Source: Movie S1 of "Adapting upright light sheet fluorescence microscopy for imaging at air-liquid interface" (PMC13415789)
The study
The authors build a device that holds a pocket of air inside the medium bath of an upright light sheet microscope, so that samples needing an air-liquid interface can be filmed live. They try it on three kinds of sample.

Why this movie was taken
It is the first test on an organ explant. A submandibular salivary gland from an E13 transgenic mouse embryo is held between two gas-permeable films, in medium with air beneath, at 37°C and 5% CO2. All that is labelled is H2B-EGFP, a histone fusion marking cell nuclei (one channel, shown blue-grey to white, brighter for more signal). The view is a single 3D rendering of part of the branching epithelium inside a bounding box, from lattice light sheet stacks that were deskewed and deconvolved. One volume was taken every 60 s, 300 time points; the printed clock runs from 0:00:00 to 5:00:00 (h:min:s). Scale bar 20 µm.

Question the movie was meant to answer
What do the cells of the explant do, judged by their nuclei, over hours of imaging in the device, and what is the condition of the tissue?

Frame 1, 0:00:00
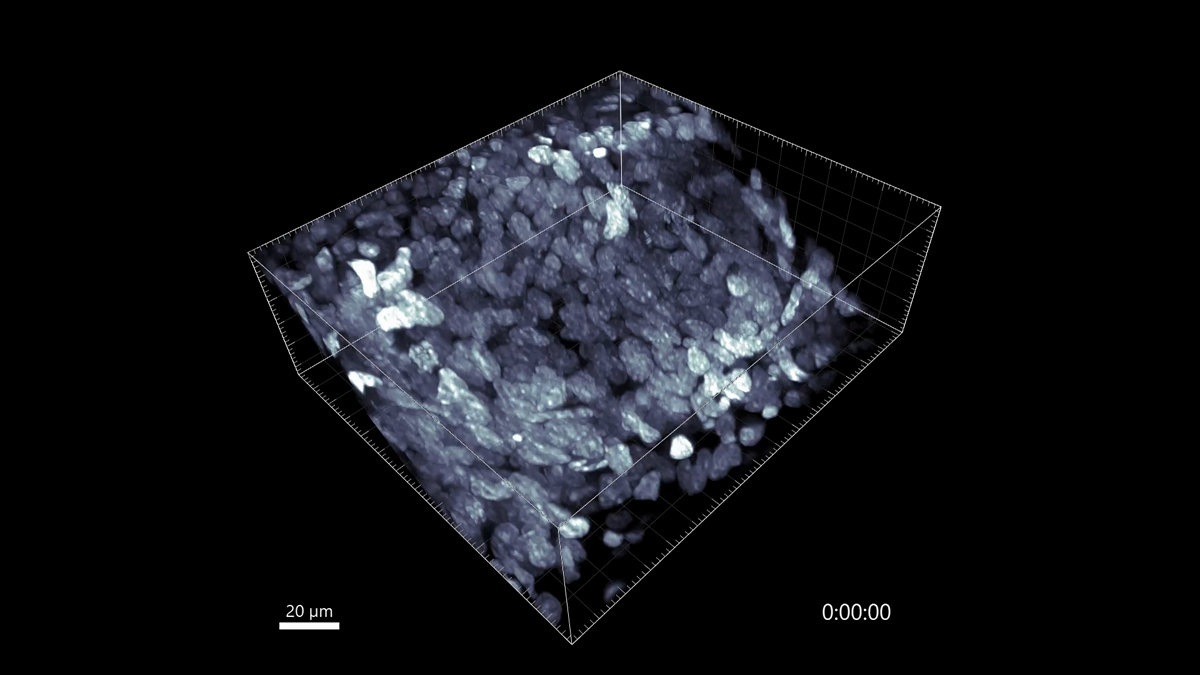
The mouse submandibular gland at E13 is a branching epithelium of solid end buds and cords embedded in loose mesenchyme. In other work on E13 explants, cells divide mostly in the outer layers of the buds, and this local growth helps fold the surface into clefts (PMC5954160). Explants keep branching in culture when held at an air-liquid interface, where oxygen reaches them easily. The experiment asks whether the tissue keeps dividing and moving, or begins to die, in this device. H2B-EGFP rides on chromatin, so it reports nuclear shape, chromatin condensation and nuclear position, but not membranes, matrix or bud borders.

At the start, the tissue is densely cellular and looks largely intact. Most nuclei are smooth ovals with bright specks, probably the chromocentres of mouse interphase chromatin. One nucleus near the margin opposite the gap has no smooth outline and is a knobbly ball of separate threads, as expected of a cell in prometaphase. Rounder nuclei pack the interior, while flattened, aligned nuclei curve around parts of the margin, perhaps mesenchymal or capsule-like cells, though nothing here marks lineage. Scattered nuclei shine much brighter: the larger ones that keep internal texture may simply carry more H2B-EGFP, whereas the small, uniformly bright bodies, including one in a gap near the edge, suggest condensed chromatin, probably in dying cells.

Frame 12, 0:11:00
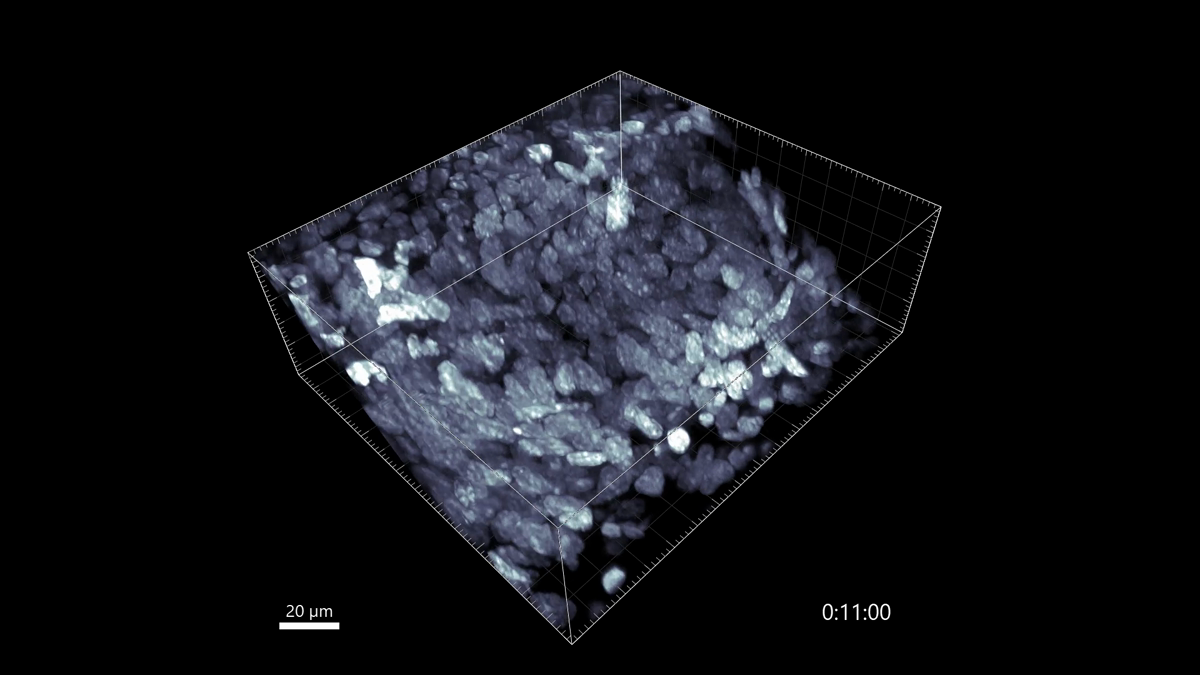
A cell near the margin opposite the gap is gathering its chromosomes for division. Its knobbly cluster flattens by 0:04 into a bar about 10 µm long and keeps that form to 0:11, as expected of a metaphase plate seen roughly edge-on. Elsewhere the tissue keeps its architecture: the packed interior and the curved bands of flattened nuclei persist. In the interior near the far edge, another nucleus is coarsely clumped by 0:10, probably a second cell entering mitosis.

Cells also reshape in the looser margin, where an elongated nucleus beside the gap narrows and bends within the first minutes, then straightens into a smoother rod. Cytoskeletal forces on a cell squeezing past its neighbours probably cause this, though H2B-EGFP cannot show the cell body. The bright body in the gap shifts slightly and changes from angular to rounded, without dividing or fragmenting. It shows faint internal texture, so a live, rounded cell rich in H2B-EGFP is possible alongside early death.

The compact bright body at the far edge is lost from view after about nine minutes, as many nuclei there change together. Tissue drift relative to the imaged volume could explain that, so I would not call it clearance of a dying cell.

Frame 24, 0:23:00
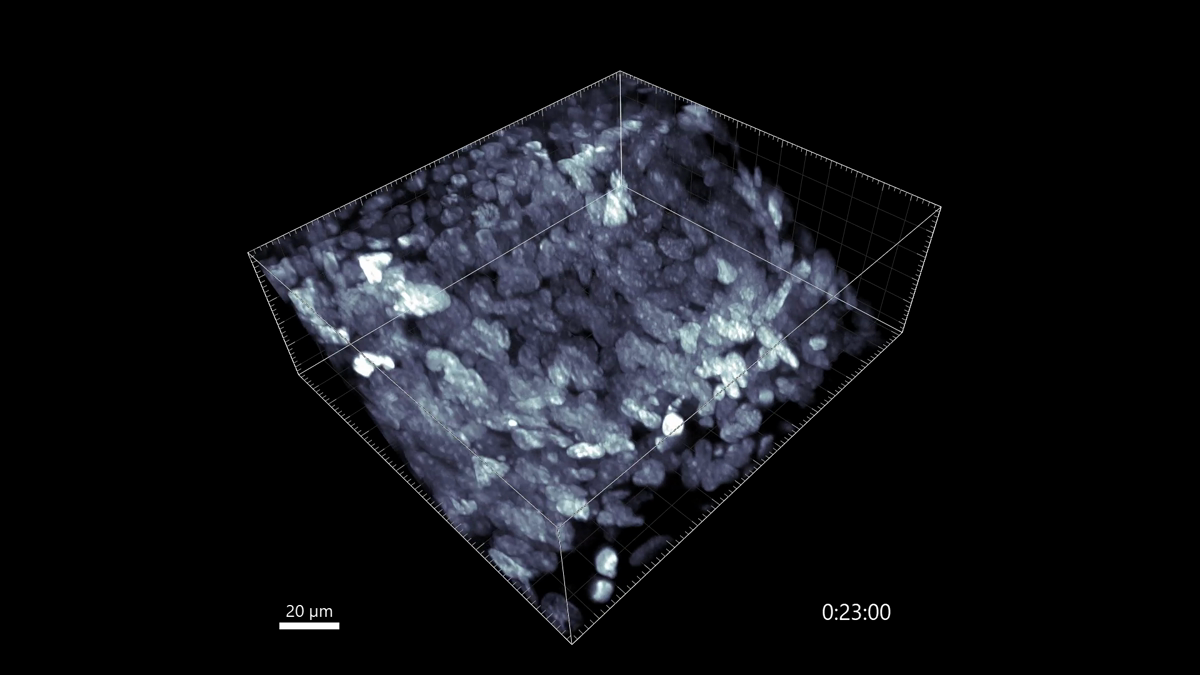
A cell near the margin opposite the gap divides. Its metaphase plate broadens at 0:14 and by 0:15 has split into two separate chromosome sets, which are roughly 12 µm apart at 0:16, a fast and complete anaphase. One set passes beneath brighter nuclei; the other comes to rest against the end of an elongated nucleus at 0:17, where it looks at first like a bent tip, and has swollen into a round daughter nucleus by 0:22. The explant is therefore alive enough to finish mitosis in this device.

A second cell is on the same path. In the packed interior near the far edge, a coarsely clumped nucleus opens into a ring by 0:13 and is a rosette of radiating arms at 0:19–0:23, a prometaphase or early metaphase figure seen end-on.

Near the margin gap, a very bright, compact nucleus changes from round to teardrop-shaped, and small bright bodies lie beside it from about 0:15. Pyknosis with fragmentation is probable, though neighbouring debris could look similar; one such cell does not indicate general decline. The isolated bright cell in the outermost gap gains a companion without itself shrinking or splitting. The second nucleus emerges gradually at the volume boundary, so tissue drift or migration into view fits better than division.

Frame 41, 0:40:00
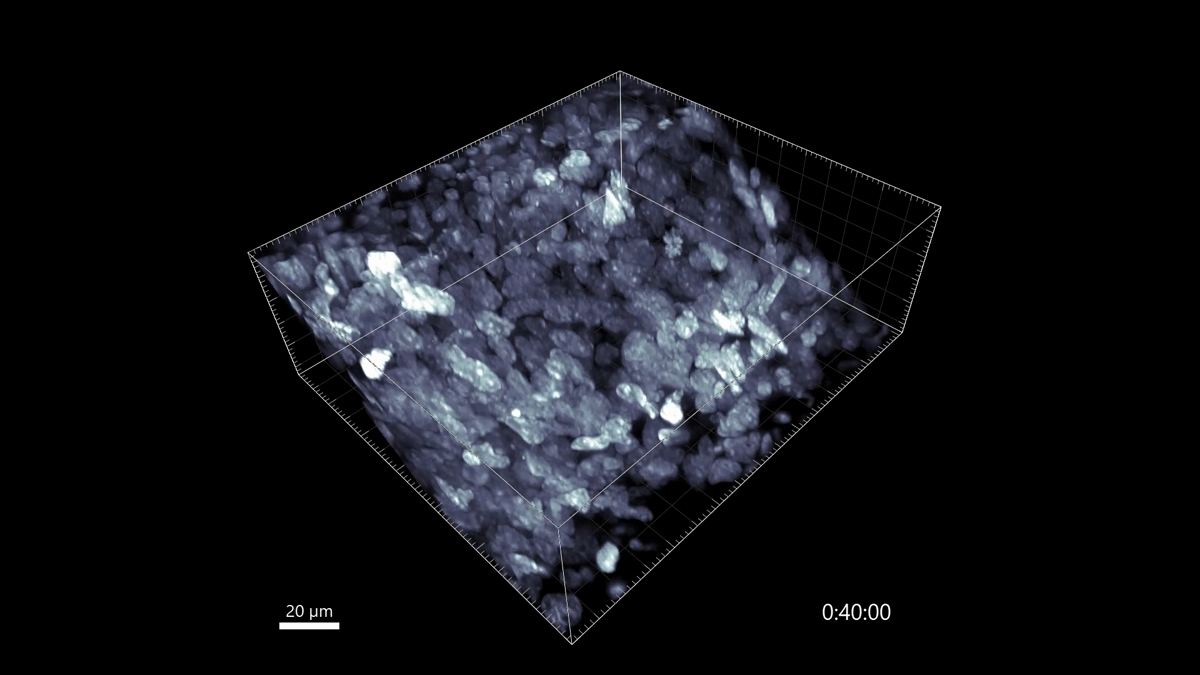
Another interior cell enters mitosis, well away from the earlier ones. Its nucleus fills with coarse threads at 0:26–0:29, as in prophase, and by 0:31 the smooth outline is gone and a loose cluster of chromosomes remains, so the nuclear envelope has probably broken down within about two minutes. At 0:40 the cluster is still knobbly and turning, with chromosomes still congressing.

The earlier rosette near the far edge leaves mitosis. It contracts abruptly to a small dense body at 0:25–0:26, shows two denser edges at 0:27, and is a single smoother, dimming nucleus from 0:30. Anaphase with the spindle along our line of sight would hide one daughter behind the other, so division is probable here, though only one daughter is seen.

Beside the margin gap, the very bright body stays compact without splitting, which favours pyknosis over mitosis. Small fragments around it rearrange, and by 0:40 a bright spot lies against a dimmer oval body; uptake by a neighbour is possible but only a guess. The adjacent nucleus draws out into a rounded head and thin tail, as if squeezing through a constriction. In the outermost gap, the bright cell persists while its companion fades toward the volume boundary, further evidence that they were not sister cells.

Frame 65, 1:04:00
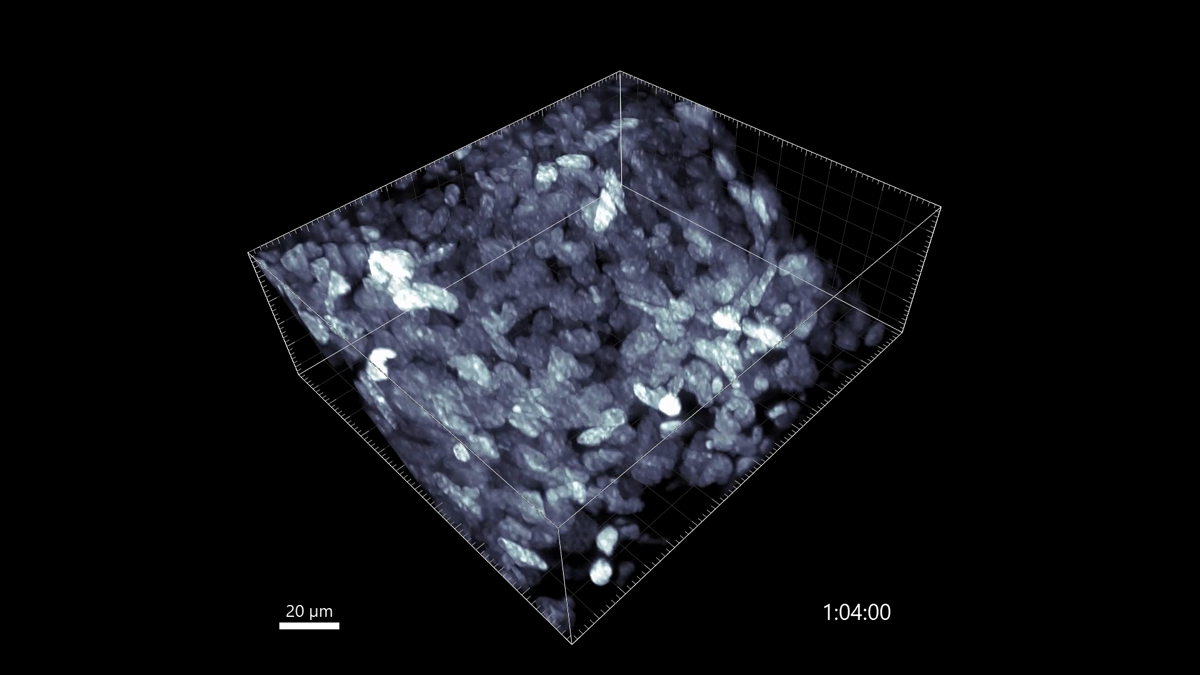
The interior cell in prometaphase at 0:40 completes its division. Its chromosomes form a ring of radiating arms at 0:45–0:49, draw together at 0:50–0:51, and are two parallel sets by 0:52. The sets are clearly apart at 0:55–0:57, about 5 µm from each other, and by 1:01–1:04 they are two small, rounding nuclei lying side by side. Chromosome congression, from the first loose cluster to anaphase, took about 20 minutes, so the spindle assembled and worked without a long arrest.

Near the tissue's opposite edge, a very bright compact nucleus becomes indented by 0:48 and stays crescent-shaped. Deformation around an obstacle could do this, as could early apoptotic chromatin; persistence without fragments does not yet decide. The suspected pyknotic body stays smooth, round and undivided, while the neighbouring nucleus loses its thin tail and thickens against it.

In the outermost gap, the companion returns as a complete round nucleus, and both cells shift the same way. Its earlier fading was therefore a boundary effect, and shared tissue drift explains much of their movement.

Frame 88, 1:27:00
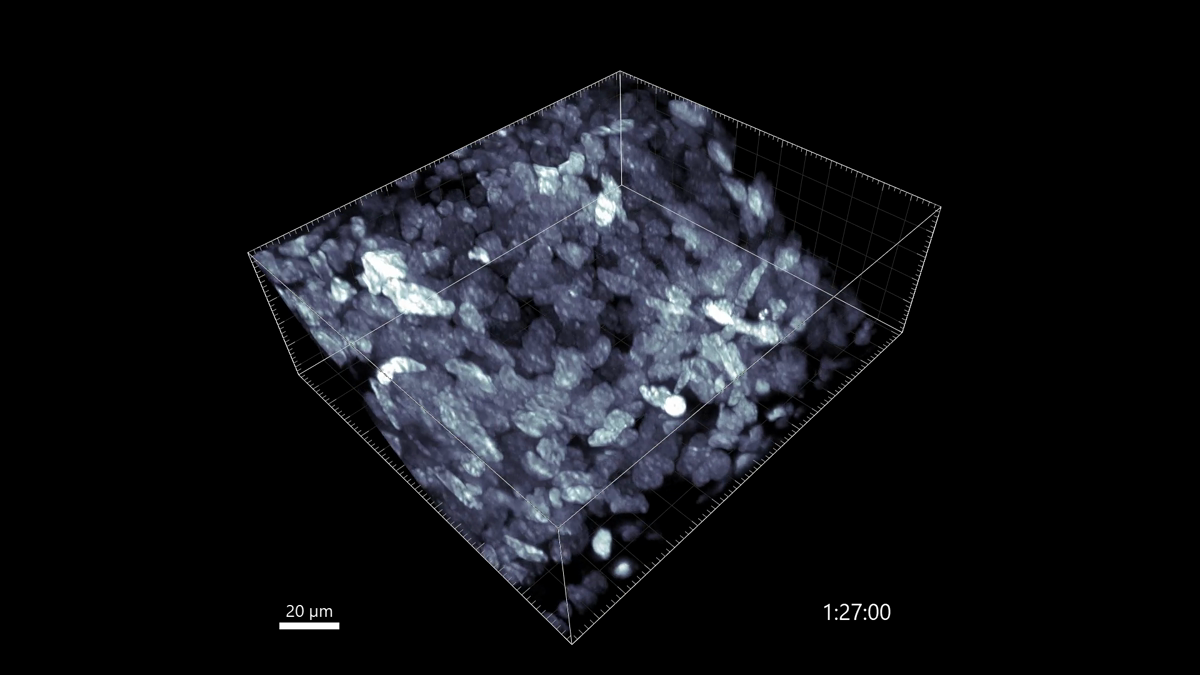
Another cell enters mitosis, just inside the curved band. Its nucleus rounds up and fills with fine separate threads at 1:13, a clear prophase figure, and by 1:15–1:17 the smooth outline is lost and a knobbly chromosome cluster remains. It stays clumped and lobed to 1:27 without resolving into two sets, so it is probably still in prometaphase or metaphase.

Cells at the margin keep changing shape. The bright crescent nucleus opens out from about 1:08, and by 1:27 it has a compact head and a long tapering arm. Active reshaping of a live cell around its neighbours now fits better than the early apoptosis I considered at 1:04, although the force source is unseen.

A few cells may be dying. Small bright bodies cluster beside the bright elongated nuclei by 1:27, and another compact bright body appears in the interior, suggesting condensed or fragmented chromatin. The suspected pyknotic body stays round and undivided. In the outermost gap, the lower nucleus shrinks and blurs from about 1:12, though clipping at the volume boundary could explain this. Most nuclei remain intact, so there is no general decline.

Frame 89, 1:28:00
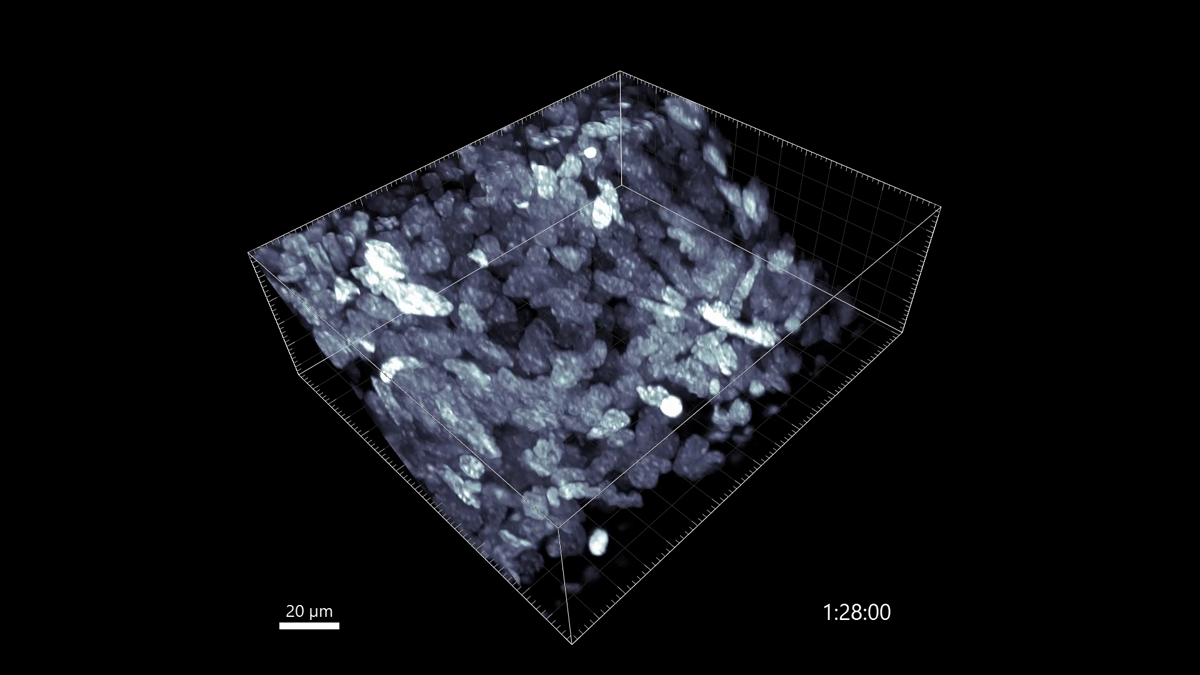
The explant seems to have shifted in depth relative to the imaged volume, rather than its cells remodelling. Within one minute nuclei across the whole field change together: those at the outer margin are cut back or lost, while others come into view along the opposite side. Cells could not migrate, die or be cleared so widely in that time. Settling of the tissue between the films or a stage refocus could cause this; the frames do not say which.

The lower nucleus in the outermost gap vanishes in this jump while its partner remains, supporting clipping as the cause of its earlier shrinkage. The small bodies beside the bright elongated nuclei also disappear, so their loss is not evidence of clearance. A compact, very bright sphere appears in the far part of the tissue, probably condensed chromatin newly brought into view, not a fresh death.

The suspected pyknotic body stays round and undivided against its lobed neighbour. The margin nucleus I read as actively reshaping at 1:27 now looks shorter, so clipping may have contributed there.

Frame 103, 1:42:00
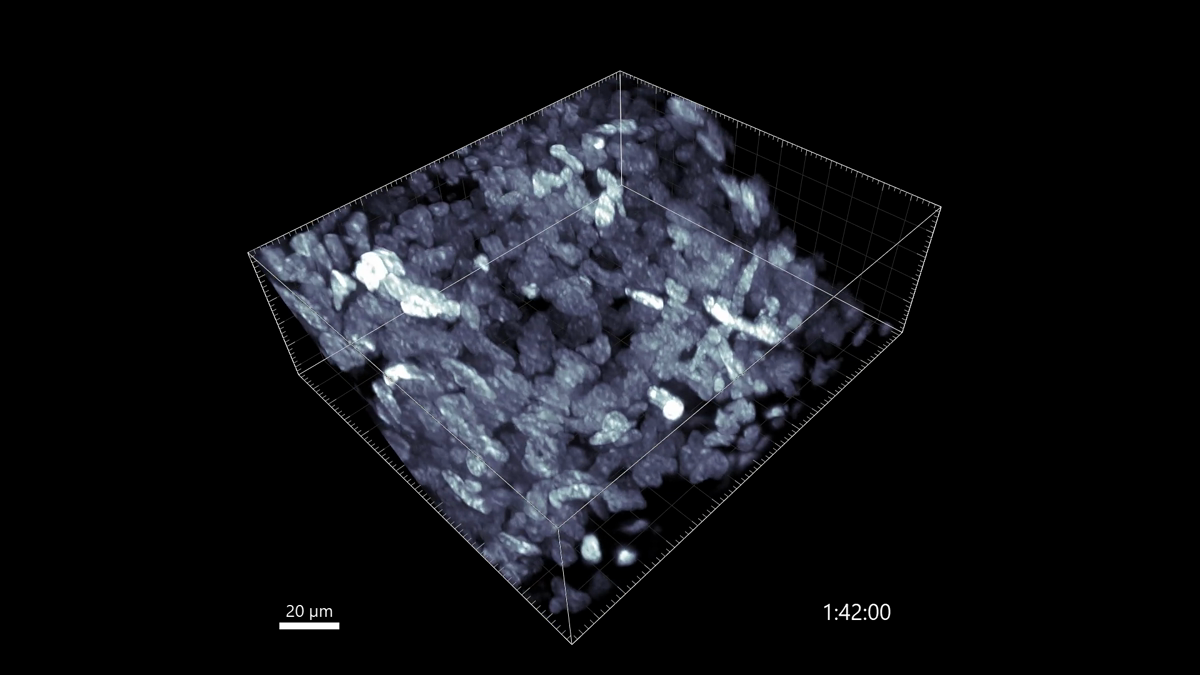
The explant's cells keep reshaping individually as the tissue drifts back, slowly this time. Nuclei at the outer margin reappear a few at a time from about 1:33, and a second bright body brightens beside the isolated cell in the outermost gap. It is probably the cell that vanished at 1:28, which would mean clipping rather than loss.

The mitotic cell inside the curved band is still a cluster of radiating chromosome arms at 1:31–1:37, then is hard to separate from the nucleus overlapping it. That is more than 20 minutes after its chromosomes condensed. No pair of daughters is resolved, so I cannot say whether it divided or is delayed.

In the bright pair near the opposite edge, the upper nucleus changes from elongated to compact and nearly ring-like, mostly after 1:37. Mitotic rounding could do this, but so could a reshaping interphase nucleus seen from a new angle; its surface lacks the separate arms of the true mitotic cells. In the interior, an elongated nucleus becomes a sharp, bright rod by 1:33 and stays so, probably a squeezed interphase nucleus.

Near the margin, nuclei draw out into thin, forked arms, as if threading between neighbours. The suspected pyknotic body remains round and unfragmented, so death still looks isolated.

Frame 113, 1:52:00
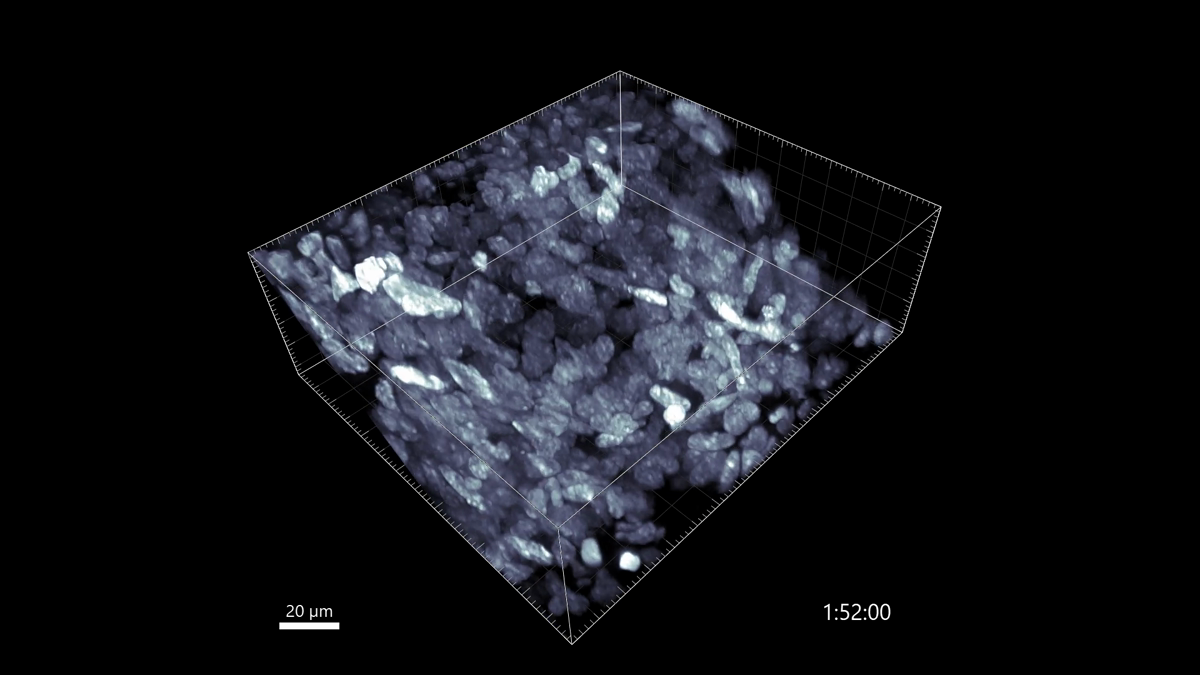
One cell at the loose margin appears to crawl rapidly past its neighbours. A thin, drawn-out nucleus appears at 1:48–1:49, seems to overlie a rounder nucleus at 1:50, and by 1:52 stretches obliquely toward the suspected pyknotic body. If these are all one nucleus, it moved about 14 µm in one minute, much faster than the tissue around it. Amoeboid migration, perhaps by an immune cell, would fit, but lineage is unmarked and separate nuclei entering the volume could mimic it. The pyknotic body looks slightly faceted by 1:52 but remains unfragmented; uptake by this cell is only a possibility.

Near the opposite edge, the ring-like nucleus becomes lobed without forming a plate or daughters, which weakens prometaphase. The interior rod has persisted about 19 minutes without anaphase, favouring a squeezed interphase nucleus. The bright crescent at that margin straightens into a rod. In the outermost gap, the returning nucleus fills out, supporting earlier clipping.

